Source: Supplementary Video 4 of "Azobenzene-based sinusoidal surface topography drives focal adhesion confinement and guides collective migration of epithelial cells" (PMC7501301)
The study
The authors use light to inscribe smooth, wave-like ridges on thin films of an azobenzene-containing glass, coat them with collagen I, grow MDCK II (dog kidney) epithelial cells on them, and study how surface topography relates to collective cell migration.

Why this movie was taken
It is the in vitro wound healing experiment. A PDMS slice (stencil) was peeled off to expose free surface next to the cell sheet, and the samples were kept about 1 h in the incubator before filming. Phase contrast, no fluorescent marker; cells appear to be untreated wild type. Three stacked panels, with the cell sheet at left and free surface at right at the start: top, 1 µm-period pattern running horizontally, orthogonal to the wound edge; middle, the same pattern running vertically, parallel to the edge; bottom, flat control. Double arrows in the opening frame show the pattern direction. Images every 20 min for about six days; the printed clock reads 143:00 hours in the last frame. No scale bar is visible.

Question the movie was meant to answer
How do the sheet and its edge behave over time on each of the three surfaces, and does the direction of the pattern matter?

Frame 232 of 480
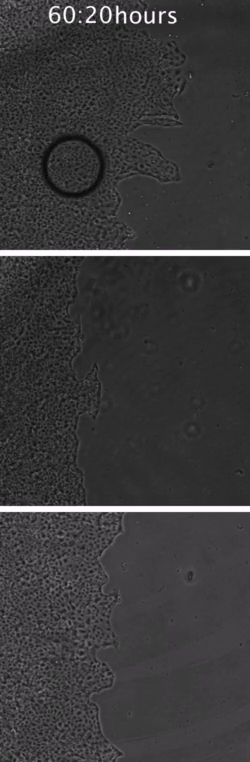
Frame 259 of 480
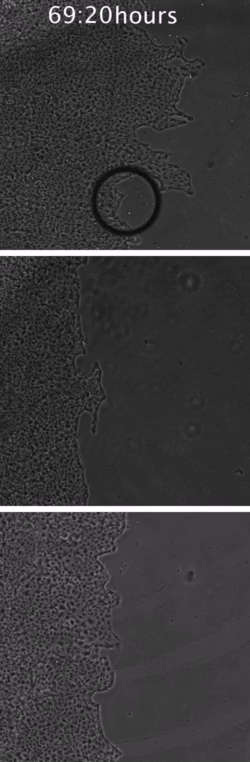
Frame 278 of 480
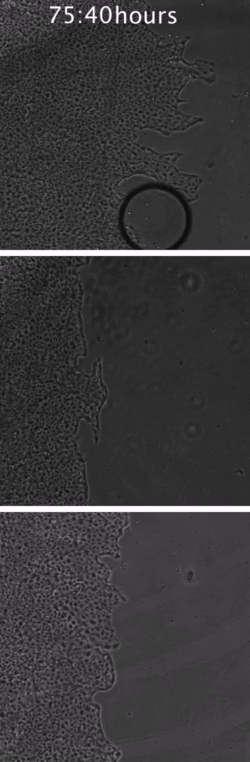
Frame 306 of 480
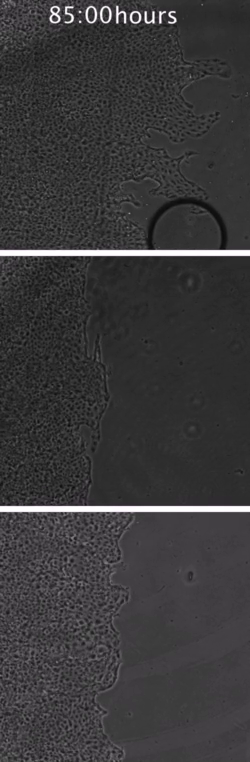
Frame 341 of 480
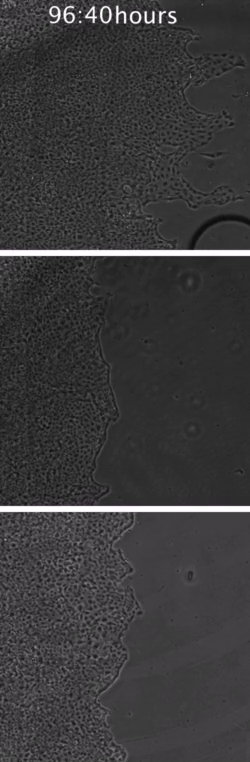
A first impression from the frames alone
Sideways-then-fill advance: arms grow along the margin, enclose bare pockets, and followers convert them into outward gain. Seen: a small protrusion stops gaining outward and extends pointed arms both ways along the ridge axis (about 50-85 h). Bare pockets lie between arms and sheet and are filled by about 91 h. A similar sequence recurs below by 116 h and again at the lower lobe after 136 h. Established: grooves bias adhesions and stress fibres, so crawling along them is easier. Inference: cells advance by a ratchet in which guidance across the direction of healing still yields net outward progress. This could explain why the sheet kept level with the flat one until about 110 h. The background predicts redirection, not this conversion.

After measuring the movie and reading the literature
Sideways arms close pockets but add little advance
In one filmed wound across fine ridges, a single bulge of the kidney-cell sheet sent arms sideways along the ridges and the gaps behind them filled, but this supplied only about a tenth of the new ground at its peak and left that stretch of edge no further ahead.

The main claim, that sideways arms drive the advance, failed the test that could be run. Two further tests could not be: there is no second parallel wound among the movies, and the filling cells carry no label.

The behaviour itself is real, once. On ridges parallel to the wound, one bulge grew from 38 to 109 px along the ridges between 45 and 85 h, while its outermost point hardly moved until 67 h. Arms pointed both ways; bare pockets behind them became enclosed and were covered by 86 h. Recurrence is weaker than described. Of six overhang events on this margin, four were at some time enclosed: two are the sides of that one bulge, two were still open at the end. The notch at 106-115 h did not pass the overhang test. Flat had eleven overhang events, two enclosed.

The first reader proposed a ratchet. New ground that had first lain behind an overhang made up 11% of gain on parallel and 2% on flat at 46-90 h, and 4% and 5% over the run; usable thresholds give 9-13% for parallel at 46-92 h. Most ground was gained directly. Arm rows led at first, drew equal, then fell behind: about 39 against 43 px over 45-110 h, and the best-gaining row blocks lay outside the arms. The two sheets' similar totals at 110 h owe much to the first 30 h, before any arms.

What differs is timing and size. Before 90 h the parallel margin had two large, lasting overhangs and flat two small ones. Adhesions aligned to the ridges (Fig. 4d) and early island spread along ridges in Supplementary Video 3 fit contact guidance. Against this, the share of advance directed along the edge was no higher on parallel than on flat, and parallel out-gained flat at 30-110 h, which simple slowing does not predict. One field per surface cannot settle either. Guidance at the flanks of a bulge, then ordinary gap closure, is my best explanation; the cause is inferred.

The source paper reports edge-aligned adhesions and border-correlated velocities, and one still shows a similar tip. Arms and pockets were not found in the parts read. Guidance along ridges and slowing across them are known in corneal and lens sheets. What remains is one modest local episode, testable on the authors' six parallel positions.

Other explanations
1. Ratchet as the main way the sheet advances, and why it stayed level with flat (first reader). For: the sequence is real once; shadowed gain at 46-90 h is six-fold that of flat; arm rows led until 70 h; parallel gained more than flat at 30-110 h (about 44 vs 34 px). Against: 9-13% of gain in its best window at usable thresholds, 4% overall, no net lead by 110 h. Gains to 110 h were 91 px parallel and 96 px flat, but about half or more came in the first 30 h (47 vs 63 px), before the arms. About 7%.
2. Generic finger and gap closure with no guidance. For: 11 overhang events on flat vs 6 on parallel; 2 of the 11 were enclosed; the orthogonal sheet closes bays; along-edge share of advance is no higher on parallel. Against: before 90 h flat had only 2 small overhangs (34 and 77 px peak), parallel had 2 large ones (172 and 195 px) lasting 29-55 h; arms are straight and ridge-aligned. With one protrusion this cannot be excluded. About 18%.
3. Artefact of drift, debris or segmentation. Against: drift 0.4 px or less; the arms are plain in raw frames. Under 2% for the main event; small overhangs (about 25-40 px) may be segmentation noise.

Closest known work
PMC3504005 (passages read), nearest: corneal epithelial sheets on ridged silk. Same: migration guided along ridges, advance across them about three-fold less efficient. Differs: leader cells appeared absent and border tortuosity was low for sheets moving across ridges; no lateral arms or pockets in those passages. Left as new: one arm-enclose-fill episode at such a border, and its small share of gain.
PMC5618285 (passages read): lens epithelial sheets slowed across microgrooves; cells in wide grooves go along rather than across.
PMC7501301 (source, read in part): edgewise velocity correlation on parallel ridges.
Not opened, search abstracts only: PMC9120158 (antiparallel endothelial streams on grooves) and PMC12527913 (crawling at convex, purse string at concave gap edges).

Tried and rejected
First segmentation caught debris in the parallel panel; replaced by background subtraction. Arrival-time gradients smooth away thin arms, so direction was re-measured from stepwise distance maps; neither shows more sideways advance on parallel. Inner-edge speed in shadowed rows was set aside: closure makes the edge jump outward. The orthogonal panel was not quantified because of a moving bubble and the clock overlay. The strictest threshold was judged unreliable. The very large late flat overhang (3140 px) lies at the right border and was not used as evidence; the late flat share of 11.9% in a check may include part of it. Video 3's later windows gave mostly sideways filling, but edges there face sideways too, so this is not independent evidence.

